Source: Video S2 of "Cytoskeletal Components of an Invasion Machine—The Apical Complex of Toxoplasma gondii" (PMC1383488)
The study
The authors partially purify the conoid/apical complex of the parasite Toxoplasma gondii, identify its proteins by mass spectrometry, tag several of them with fluorescent proteins and film them in living parasites.

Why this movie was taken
It follows one of the tagged proteins, TgMORN1, as parasites divide inside host cells. Daughters are built inside the mother and then bud out. Living transgenic parasites grow in vacuoles in a monolayer of human fibroblasts; the caption says several vacuoles are seen, with two or four parasites each. Green: EGFP-IMC1, marking the inner membrane complex (IMC) of mother and daughters. Red: mRFP-TgMORN1, a protein made almost entirely of MORN repeats. No drug treatment is mentioned. The movie opens with a title card with drawings. Left panel: DIC, a single plane from the middle of the stack; the host cells, not fluorescent, are seen only here. Right panel: fluorescence, a projection of the deconvolved 3D stack (0.6 µm steps). One stack every 10 min, 16 h 40 min in total; no clock in the frames shown. Scale bar 5 µm.

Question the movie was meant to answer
Where is TgMORN1 relative to the IMC of mother and daughters, and does its distribution change over the division cycle?

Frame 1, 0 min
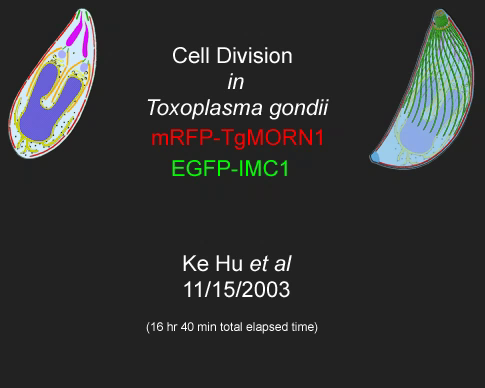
Toxoplasma gondii divides by endodyogeny: a mother cell inside its vacuole assembles two daughters within her own cytoplasm, and they later bud out wrapped in her plasma membrane. No living parasite is visible yet, because this opening frame is a title card, so the stage of the filmed cells is still unknown.

The drawings set out the architecture. In one, microtubules run from the conoid-bearing apical end down roughly two thirds of the body, beneath the pellicle. There, flattened IMC sacs and a protein meshwork containing IMC1 support the plasma membrane. The other drawing shows a U-shaped nucleus, each lobe apparently partly enclosed by a curved daughter scaffold, so it probably depicts a mother mid-division.

From other work, daughter scaffolds start near the duplicated centrosomes and grow from apical to basal, enclosing a nuclear lobe and a share of the organelles, while the mother's cortex persists until late and is then dismantled or recycled. EGFP-IMC1 should therefore outline mother and daughters alike. MORN repeats are often linked to membrane association, so mRFP-TgMORN1 could mark specialised sites on the IMC. The movie asks where those sites lie, and whether TgMORN1 moves or is rebuilt as the daughters form, elongate and emerge.

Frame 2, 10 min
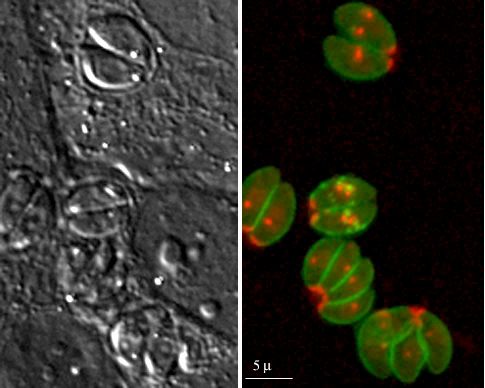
Living parasites now appear, and TgMORN1 occupies distinct sites in cells at different division stages. IMC1 outlines each mother's cortex. TgMORN1 is concentrated at one end of the parasites, most clearly where the four-cell group converges, so this is probably the basal pole, where sisters commonly remain joined after division.

Most parasites also carry a single internal TgMORN1 spot. From other work this is likely the centrocone, a nuclear-envelope structure that houses the spindle. In the uppermost pair, one parasite has two separated spots and its sister one elongated spot, as if the centrocone is duplicating slightly out of step.

The pair in the middle is further along: each mother contains a cluster of TgMORN1 foci intermingled with IMC1-rich patches, probably paired daughter scaffolds just starting, while her own cortex and basal TgMORN1 persist. So TgMORN1 seems to gather at new buds without first leaving the mother's base. Neighbouring vacuoles are evidently not synchronised.

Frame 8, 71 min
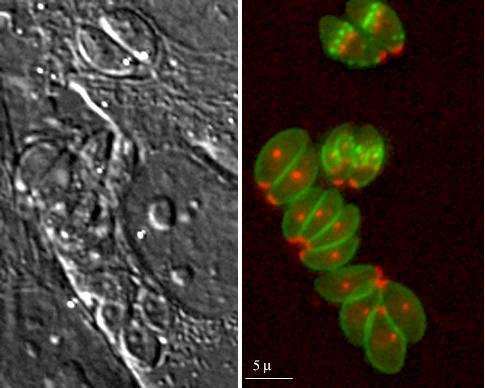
The two dividing pairs build daughters, and TgMORN1 separates from the initial clusters into the growing edge. In the uppermost pair, the doubled internal TgMORN1 spots are joined by IMC1 patches within about 20 min, supporting the idea that centrocone duplication closely accompanies bud initiation. By 71 min, IMC1-rich scaffolds lie toward the mother's apical side with TgMORN1 on their base-facing side. The sisters' slight lag did not stop them budding almost together.

The middle pair, already ahead, now contains elongated IMC1 outlines with TgMORN1 near their basal margins and spots inside, probably inherited centrocones. TgMORN1 thus appears to travel with the advancing edge, where it could organise a basal ring as IMC1 is added behind it. Each mother's own basal TgMORN1 persists, so the daughters' rings probably form anew or from another pool.

The other vacuoles keep single spots and no daughters. The lowest foursome splays apart but stays joined at its TgMORN1-rich bases.

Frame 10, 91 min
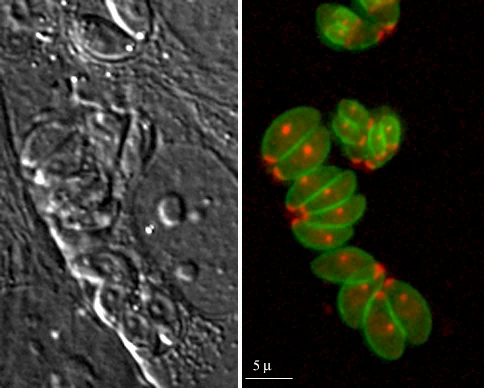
The middle pair is approaching daughter emergence. By 81 min its daughters have closed-sided, elongated IMC1 shells in place of patchy scaffolds, and by 91 min each mother holds two distinct daughters that fill her apical part. Her sides now fit closely around them and the two mothers splay apart, so budding has probably begun, although the fluorescence cannot show whether the plasma membrane has wrapped each daughter.

Each daughter has one internal TgMORN1 spot and a TgMORN1 bar at its basal edge, which strengthens the case for one inherited centrocone plus a basal ring seen side-on. The mothers' own basal TgMORN1 remains beyond those bars, on a residual base not yet taken over, so maternal and daughter pools are still separate at this late stage.

The uppermost pair follows: its IMC1 patches are joining into daughter outlines with TgMORN1 toward the base. The other vacuoles still show single spots and no buds.

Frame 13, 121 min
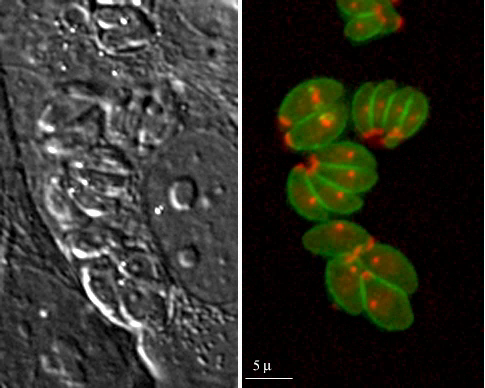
The middle pair completes daughter emergence: its two mothers give way to four parasites. By 101 min the daughters' basal TgMORN1 bars have moved further toward the mothers' bases, and by 111 min the four daughters lie side by side, separated by single IMC1 boundaries with no maternal outline around them. The mothers' IMC has probably been dismantled or recycled while their plasma membrane wraps the daughters. By 121 min, daughter and maternal basal TgMORN1 crowd together in one half of the group, so the movie can't say whether the old pool is inherited or discarded. In the other half, a small IMC1-positive remnant persists beyond the bars, probably unresorbed maternal base.

The neighbouring two-cell vacuole now starts budding. Its large TgMORN1 spots elongate or split, and IMC1 patches appear beside them, first in one sister at 111 min, then in both, while basal TgMORN1 stays put. This repeats the sequence seen earlier.

The uppermost pair's daughters lengthen toward the base; both foursomes remain undivided.

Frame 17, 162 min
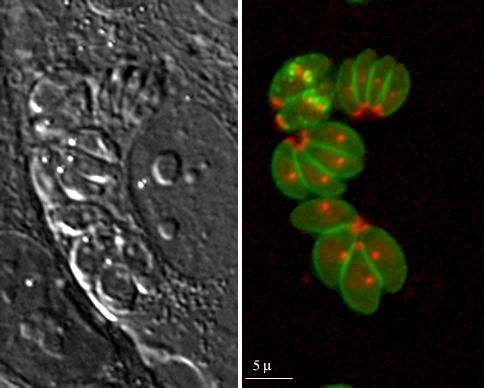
The two-cell vacuole builds its daughter scaffolds. TgMORN1 stays at the centre of each mother while IMC1 accumulates around it: one sister leads at 131 min, both carry bright patches by 141 min, and by 162 min each holds several IMC1 foci with TgMORN1 between them. The doubling or elongation of the TgMORN1 spots came before most of this IMC1, so TgMORN1 probably marks the bud site early, before IMC1 is added in bulk. The extra foci could be scaffold edges seen in projection or IMC1 not yet incorporated. Both mothers keep basal TgMORN1.

The four new parasites mature. Their IMC1-positive remnant shrinks and is gone by about 141 min, which supports resorption, and basal TgMORN1 tightens into two dense clusters, perhaps one per sister pair. Each base is thus TgMORN1-rich soon after birth, although old and new pools remain indistinguishable.

Both foursomes keep single spots without buds; the lowest regroups around its converging bases. The uppermost pair drifts out of view.

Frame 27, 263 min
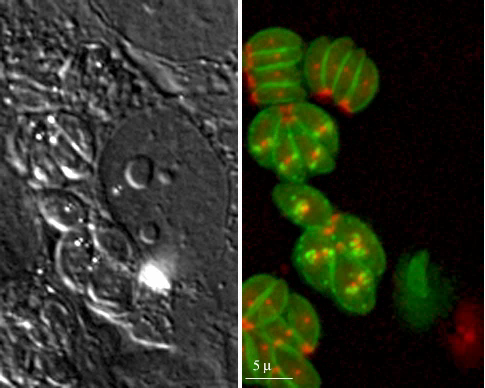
The two-cell vacuole completes endodyogeny while both older foursomes enter it. In the pair, scattered IMC1 foci give way to paired daughter shells between about 172 and 192 min. One daughter bulges clear of its mother at 212 min, and by about 242 min four parasites lie side by side, roughly two hours from first buds. This birth separates the two basal pools better than the earlier one: at 222 to 232 min an IMC1-lined remnant of one mother's base lies between the daughters' new TgMORN1 bars and her own cap. The cap then dims and loses its outline as the remnant disappears, and by 263 min only the row along the newborns' bases stands out. The old pool thus seems to decline around birth, although dispersal and merging with the daughters' rings would look alike here.

In the foursomes, internal TgMORN1 spots broaden or split around 212 to 232 min. IMC1 patches follow, first in one cell of the lower group at about 222 min, and by 263 min all eight mothers carry them. Sisters are closely, though not perfectly, synchronised, either because they inherited the same timing or because they stay connected through the residual body, which other work links to synchronous division (PMC6372287). Basal TgMORN1 remains in these mothers, again favouring assembly at buds without emptying the old base.

The earlier newborns keep single, faint spots and no buds. The blurred body beside the lower foursome, displaced between channels, is probably a loose parasite moving during acquisition.

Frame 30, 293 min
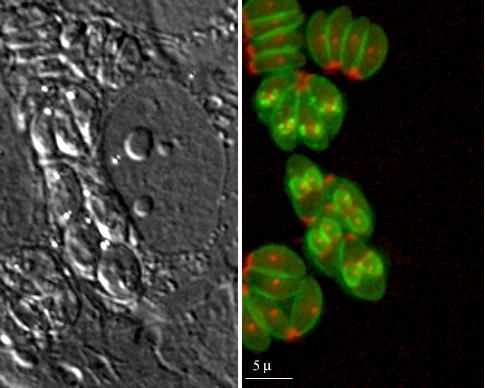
The lower budding foursome turns its IMC1 patches into recognisable daughters within about 30 min. One mother shows small IMC1 rings by 273 min, and by 293 min each holds paired oval outlines with a TgMORN1 spot inside each daughter and, where the view is favourable, short TgMORN1 bars on the base-facing side. That repeats the earlier divisions: IMC1 probably extends the scaffold behind a TgMORN1-bearing edge while the inner spot, probably the centrocone, is enclosed. The mothers splay into a staggered chain, yet their basal TgMORN1 persists, now as separate small foci, so old bases are not being drained to supply the buds.

The foursome above, whose patches appeared about 20 min later, still has only IMC1 foci around a central TgMORN1 signal at 293 min, with no closed outlines. Timing is therefore tighter within a vacuole than between vacuoles.

The newborn groups keep single spots without buds. So does a further vacuole coming into view beside the lower foursome, a larger group whose parasites also meet at TgMORN1-rich bases. The blurred body is gone by 273 min, consistent with a moving loose parasite.

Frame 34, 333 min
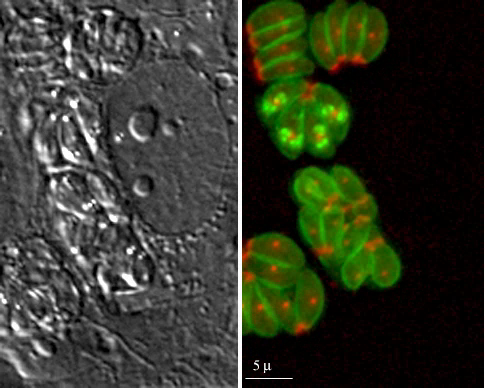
The lower foursome completes endodyogeny, and its daughters' basal TgMORN1 closes on the mothers' bases as they elongate. In the uppermost mother, the bar spans both daughters at 313 min, with a clear gap to her own basal TgMORN1. That gap has nearly closed by 323 min, and by 333 min a narrower basal signal remains, perhaps because the ring contracts (known for this basal complex from other work). Her apical tip outlasts the daughters' elongation, then her outline is gone. About eight parasites now share one vacuole, roughly 100 min after budding began, though old and new basal pools again merge. One mother's daughters appear to point in opposite directions, so daughters need not share her polarity.

The foursome above hasn't advanced: its bright IMC1 foci still cluster around TgMORN1, about 80 to 90 min after its first patches, when the lower group is already emerging. Its foci gain IMC1 without forming elongated shells, perhaps because an early assembly step is slow. The other groups keep single spots without buds.

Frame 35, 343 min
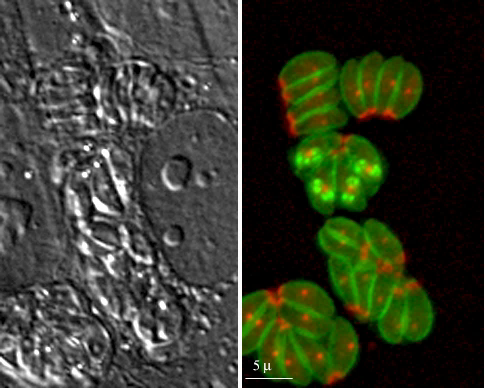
The lower vacuole is settling after division. In the mother whose parasites were still crowded together at 333 min, an IMC1 boundary now runs between two daughters, each with a single internal TgMORN1 spot. Nearby basal TgMORN1 has changed from separate bars to more compact patches between the newborns, as after the earlier births. This could reflect contraction of the basal rings or merging of old and new pools, and crowding prevents a choice.

In the delayed foursome, IMC1 foci form paired clusters flanking a central TgMORN1 spot, most clearly in the two mothers farthest from the shared base. This fits two daughters beside a still-central centrocone, but no shells have elongated. About 90 to 100 min have passed since its first patches, compared with 60 to 70 min from patches to shells in the two-cell vacuole and about 50 in the lower foursome, so its early phase is slow but not yet blocked.

The other vacuoles keep single spots without buds.

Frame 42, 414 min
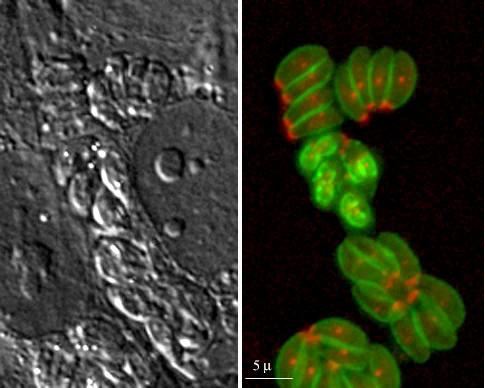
The eight newborns in the lower vacuole reorganise from a staggered chain into a compact rosette. Between 364 and 384 min their separate TgMORN1-rich bases are brought together in the middle, with apical ends facing outward. From other work, sisters stay linked at their bases through a residual body, and parasites whose link is weakened fail to form rosettes (PMC6372287), so those links probably pull or guide the regrouping. TgMORN1 there appears as short bars and curved bands at 394 to 404 min, consistent with basal rings seen obliquely. Each parasite's internal spot remains single where visible.

The delayed foursome finally advances. By 384 min its IMC1 foci give way to more continuous, oval outlines around doubled TgMORN1 spots, and by 394 to 414 min one mother beside the shared base, seen from the side, holds two parallel shells with a TgMORN1 bar across their base-facing edge and her own basal TgMORN1 beyond a clear gap. Normal scaffold architecture is therefore being built, only late: about 150 min after the first patches, more than twice the earlier interval. In the other mothers the shells are tilted, so they look rounder and their rings are harder to see. None has emerged.

The other vacuoles remain unbudded.

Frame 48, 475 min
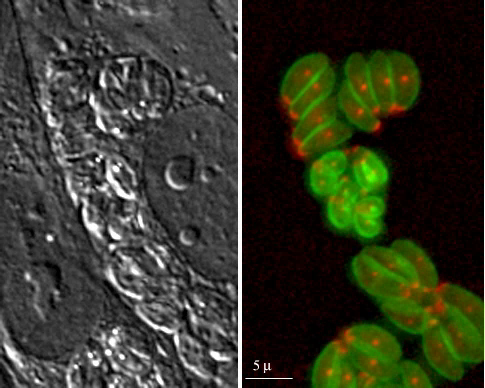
The delayed foursome's daughters grow toward the mothers' bases. In the mother seen from the side, the paired shells lengthen from roughly 3 to 4 µm between 404 and 475 min, and their TgMORN1 bar moves toward her basal TgMORN1 and narrows as the shells taper. That repeats the earlier divisions, at a slower pace. In the mother farthest from the shared base, two rounded shells each enclose a TgMORN1 spot by 475 min, and broad TgMORN1 patches lie between the shells of her neighbours. These are probably basal rings viewed obliquely, so the roundness reflects viewing angle more than a failure to elongate. No daughter has clearly emerged.

In the eight-cell rosette, the central TgMORN1 bars draw into tighter clusters, and by 465 to 475 min these separate into two neighbouring groups as the parasites spread along the host cell. Basal links thus probably hold subsets of sisters more closely than the whole rosette.

In the upper-right foursome, one parasite begins to slant from about 414 min, and by 475 min its TgMORN1-capped base stands clear of its sisters' row, so that basal tie is loose or stretchable. The upper groups keep single internal spots without buds, but the spots begin to brighten relative to the basal TgMORN1.

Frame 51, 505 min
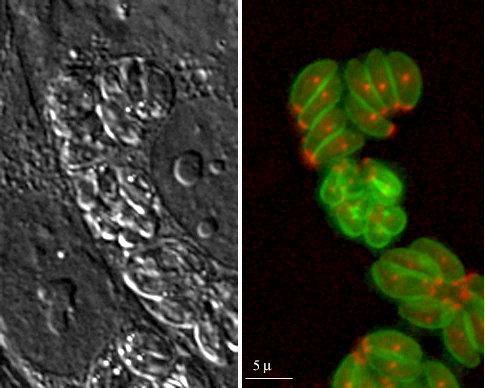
The delayed foursome moves from growing its daughters to the start of their emergence. In the mother farthest from the shared base, the outline notches between her two IMC1 shells, and by 495 to 505 min they form two separate lobes, each with internal TgMORN1. Her cortex no longer encloses both smoothly, so it is probably being dismantled as the daughters bulge out. In the mother seen from the side, the long, tapered shells keep a compact TgMORN1 signal at their base-facing ends, close to her own basal focus. The other two mothers show broad TgMORN1 patches across rounded outlines, probably rings seen obliquely, so the four are not equally advanced or not equally tilted.

This comes 240 to 260 min after the first patches, at least twice the earlier divisions. Both parts were drawn out: about 150 min from patches to shells, then about 100 min more to this point, compared with roughly 60 and 50 before. A general slowing fits better than failure of one step.

The rosette keeps its two basal TgMORN1 groups. The other vacuoles retain single internal spots and strong basal TgMORN1, without buds.

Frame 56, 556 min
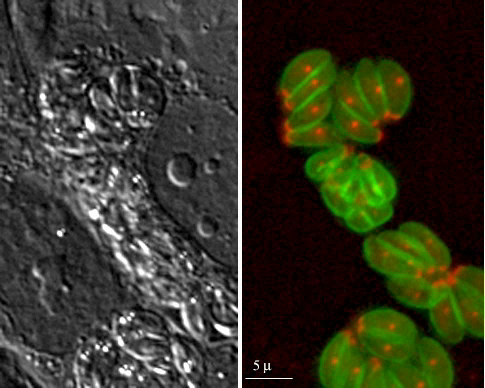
The delayed foursome's daughters come apart as slender parasites. From about 515 to 525 min the two-lobed outline gives way to narrower profiles, and by 545 to 556 min several wedge-shaped parasites lie side by side, their bright IMC1 boundaries converging near TgMORN1 foci. One small cluster extends out toward the vacuole above, with TgMORN1 at its basal end. The smooth maternal outlines are largely gone, so emergence is well advanced, although overlap prevents a reliable count of eight. Shells that had looked round probably tilted into side view, with some late lengthening. IMC1 stays brighter than in neighbouring parasites, perhaps because new sheets are still stacked or maternal IMC is incompletely cleared.

In the rosette, basal TgMORN1 spreads into a row of short bars and spots between the parasites, so the two groups seen earlier are not fixed.

In the two upper vacuoles, which have no buds, the single internal spots have strengthened: in the foursome of the two-cell vacuole's progeny, the spot-to-base ratio of TgMORN1 is now about twice that at 414 min. As the spot is probably the centrocone, it seems to gather TgMORN1 slowly between divisions.

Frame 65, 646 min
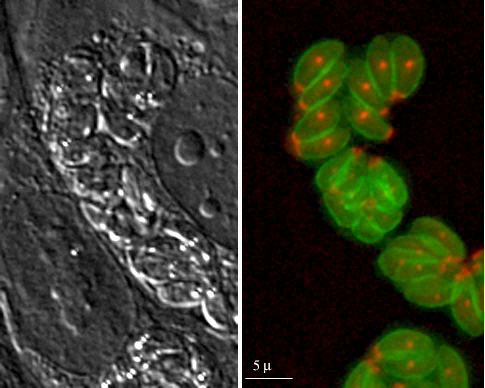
The delayed foursome's progeny consolidate into one compact cluster, showing that the slow division ends in organised daughters. The small group that had extended toward the vacuole above is drawn back against the rest, mostly between 606 and 646 min. The parasites pack as narrow wedges with rounded outer ends, and IMC1 becomes more even along their boundaries, though still brighter than in neighbouring groups. New sheets are probably maturing and leftover maternal IMC clearing; other work shows maternal IMC being salvaged into daughters after they emerge (PMC4134349). TgMORN1 sits in several separate patches, two at the cluster's edge and another near its centre, so the bases don't all meet at one point and the full set of daughters can't be counted.

In the upper-right foursome, the slanted parasite keeps its own TgMORN1-capped base, and by 646 min the sister next to it has slanted too, dividing the group into two pairs. Basal ties there are loose or stretchable. Internal TgMORN1 spots in both upper vacuoles have nearly levelled off at the strength reached around 556 to 606 min. None has split and no IMC1 buds appear. The eight-cell rosette and lowest group also stay unbudded.

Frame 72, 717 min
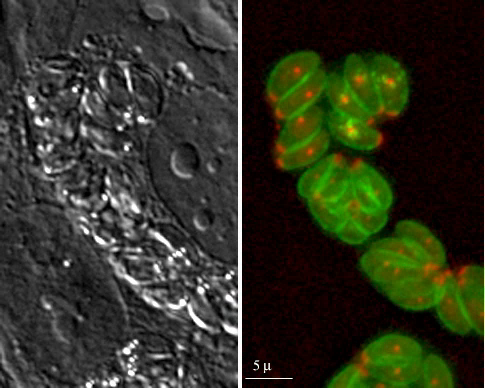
The upper-right foursome begins a new round of endodyogeny, with the outermost slanted parasite in the lead. IMC1 patches join its internal TgMORN1 spot by 677 min and brighten. Its three sisters follow: faint IMC1 reaches the spot of the parasite farthest from the leader by about 697 to 707 min, and foci sit beside the TgMORN1 spots of all three by 717 min. The spread of 20 to 40 min, with the leader's base standing apart from its sisters', suggests either an inherited cycle clock or a connection that survives stretching. Other work links synchrony to communication through the residual body (PMC6372287), and the movie cannot choose between them. Basal TgMORN1 remains in place, again favouring a separate pool for buds.

The internal spots had already been strong for nearly two hours before the first patches, and the adjoining foursome has equally clear single spots but no IMC1 buds. A strong spot therefore precedes budding but doesn't predict when it comes. The delayed cluster keeps its compact arrangement and bright IMC1 boundaries, and the rosette and lowest group remain unbudded.

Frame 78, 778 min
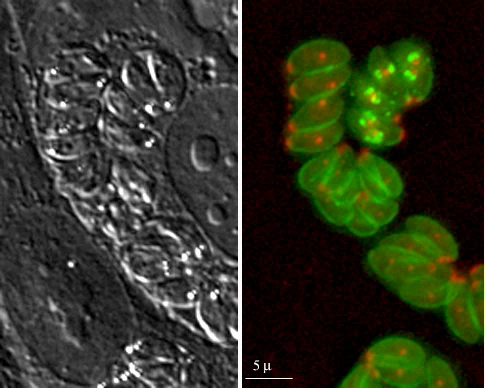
The upper-right foursome keeps loading IMC1 onto its buds but hasn't turned them into daughter shells. In all four mothers, IMC1 grows from faint patches beside TgMORN1 into several bright, compact foci around it, and in the leader these form two clusters by 768 to 778 min, one for each daughter. Smaller IMC1 specks spread through the mothers from about 737 min, as they did in the quick early divisions, so they probably belong to normal budding: IMC1 waiting to be built in, or drawn from the mothers' cortex. The mothers' IMC1 boundaries become less distinct, although DIC still shows separate, intact bodies and basal TgMORN1 persists. About 100 min after the first patches there are still no shells, longer than the 50 to 70 min of the early divisions but shorter than in the delayed foursome. Imaging stress is possible but untested.

The adjoining foursome regroups without dividing: its two angled pairs swing into one parallel stack, with TgMORN1-capped bases along one side and single internal spots. Basal ties evidently allow whole pairs to pivot. The delayed cluster, rosette and lowest group remain unbudded.

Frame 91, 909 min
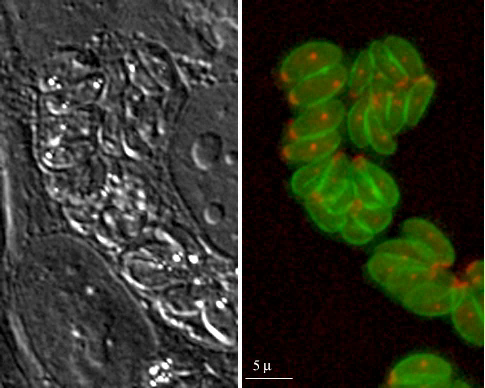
The upper-right foursome completes endodyogeny. The leader has paired oval shells around TgMORN1 spots by 788 to 798 min, and its sisters follow by 818 to 828 min. The surrounding specks fade as this happens, which fits IMC1 being incorporated into scaffolds. By 838 to 869 min long daughters pack the mothers, with TgMORN1 bars at their basal ends; some bars face away from the mother's base, so these daughters don't share her polarity. By 909 min about eight slender parasites have replaced the mothers, with bright IMC1 edges and single internal spots where visible. Patches took about 110 min to become shells, and shells about 90 to 110 min to become separate parasites. Both intervals are nearly twice those of the quick divisions, so the whole programme has slowed, rather than one step limiting it.

The mothers' own basal TgMORN1 stays distinct from the daughters' bars to about 858 min. In the leader it then dims, and by 889 min it can no longer be picked out. Fading as the maternal base is lost would explain this, though transfer to the daughters cannot be excluded.

The adjoining foursome loosens into two pairs while keeping TgMORN1-capped bases and single spots. The other groups remain unbudded.

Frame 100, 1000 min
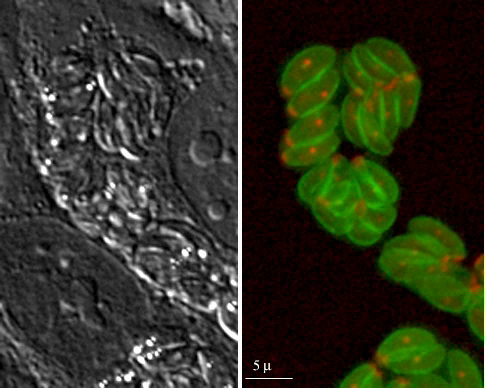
The eight newborns in the upper-right vacuole settle into an ordered group after their budding. By 929 to 939 min most have sorted into two opposing sets, apical ends outward, with their TgMORN1-capped bases drawn together between them. By 990 to 1000 min that dense TgMORN1 cluster has spread into a short band, with a separate basal patch at the side. The earlier rosette regrouped in a similar way, so basal links, probably through a residual body, may again guide packing. Each internal TgMORN1 spot remains single where resolved, and dimmer than in the undivided neighbours.

The adjoining pairs close back into a stack, still without established buds more than seven hours after their spots reached full strength. A faint IMC1 dot beside one spot in the last frame is too small and brief to count as a bud. The delayed cluster and rosette are unchanged, and the lowest vacuole shows no buds as more of it enters view.

Across the movie, TgMORN1 keeps an internal and a basal site. The internal spot is dim after birth, strengthens over hours, then broadens or doubles as buds form. TgMORN1 gathers at new buds before most IMC1 and reaches the daughters' basal edges while the mothers' basal pool persists. That old pool fades around birth, but where it goes is unresolved.

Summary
*Toxoplasma* builds two daughters inside each mother on new IMC scaffolds. The mother's cortex persists until late, then disappears as they emerge. TgMORN1 marks a single internal spot, probably the centrocone, and the basal end. The spot is dim after birth and strengthens over hours. Before budding it broadens or doubles; IMC1 patches then gather around it and become shells with TgMORN1 at their basal edges.

The middle pair was budding at 10 min and had become four parasites by 111-121 min. The neighbouring two-cell vacuole budded at 111-121 min and yielded four by about 240 min. The lower foursome took about 100 min, giving about eight by 333 min, which formed a rosette by 384 min. The foursome above started at about 242-253 min but emerged only around 505-556 min. The upper-right foursome, the middle pair's progeny, began at about 677 min and gave about eight by 909 min. Sisters were nearly synchronous; separate vacuoles were not. Several groups never divided again by 1000 min.

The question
TgMORN1 lies at the basal end of the mother's IMC and in an internal spot, and its distribution changes with division. It gathers at new buds, then sits at the daughters' advancing basal edges, with one spot inside each daughter. The mother's basal signal persists meanwhile. After birth, the daughters' signal becomes compact.

The movie answers this well for location and sequence: see 10, 71, 91 and 293 min, the basal approach at 313-333 min, and the side view at 404-475 min. Old and new basal pools are separate at 222-232 and 838-858 min, and the old one then dims. The movie doesn't settle whether that pool disperses or joins the daughters, the internal spot's identity, or whether basal bars are complete contracting rings. Ten-minute sampling also leaves the exact order of TgMORN1 and IMC1 recruitment uncertain.

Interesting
Division pace varies as a whole. Patches became shells in about 50-70 min and shells became parasites in about 50-60 min in the early divisions, about 110 and 90-110 min in the upper-right foursome, and about 150 and over 100 min in the delayed one. Scaffold shape and TgMORN1 placement stayed normal, so general slowing fits better than one failed step (moderate confidence). The cause is unknown; vary light dose and EGFP-IMC1 expression.

Later cycles are long or halt. The upper-right group took about 790 min from birth to the next birth, against about 7 h reported for RH strain parasites (PMC4134349); the adjoining foursome showed no established buds about 760 min after birth, despite internal spots that had roughly doubled relative to the base between 414 and 556 min. Photodamage, host condition or a cycle pause could explain this. Compare unfilmed vacuoles and add centrosome and DNA markers to learn what the bright spot means.

Newborns regroup base-to-base (364-384 and 929-1000 min), and basal contacts let pairs pivot. A flexible residual-body link is plausible (moderate confidence); other work shows it is needed for rosettes and synchrony (PMC6372287). Test it here by laser-cutting basal contacts, or by photobleaching a cytosolic marker in one sister.

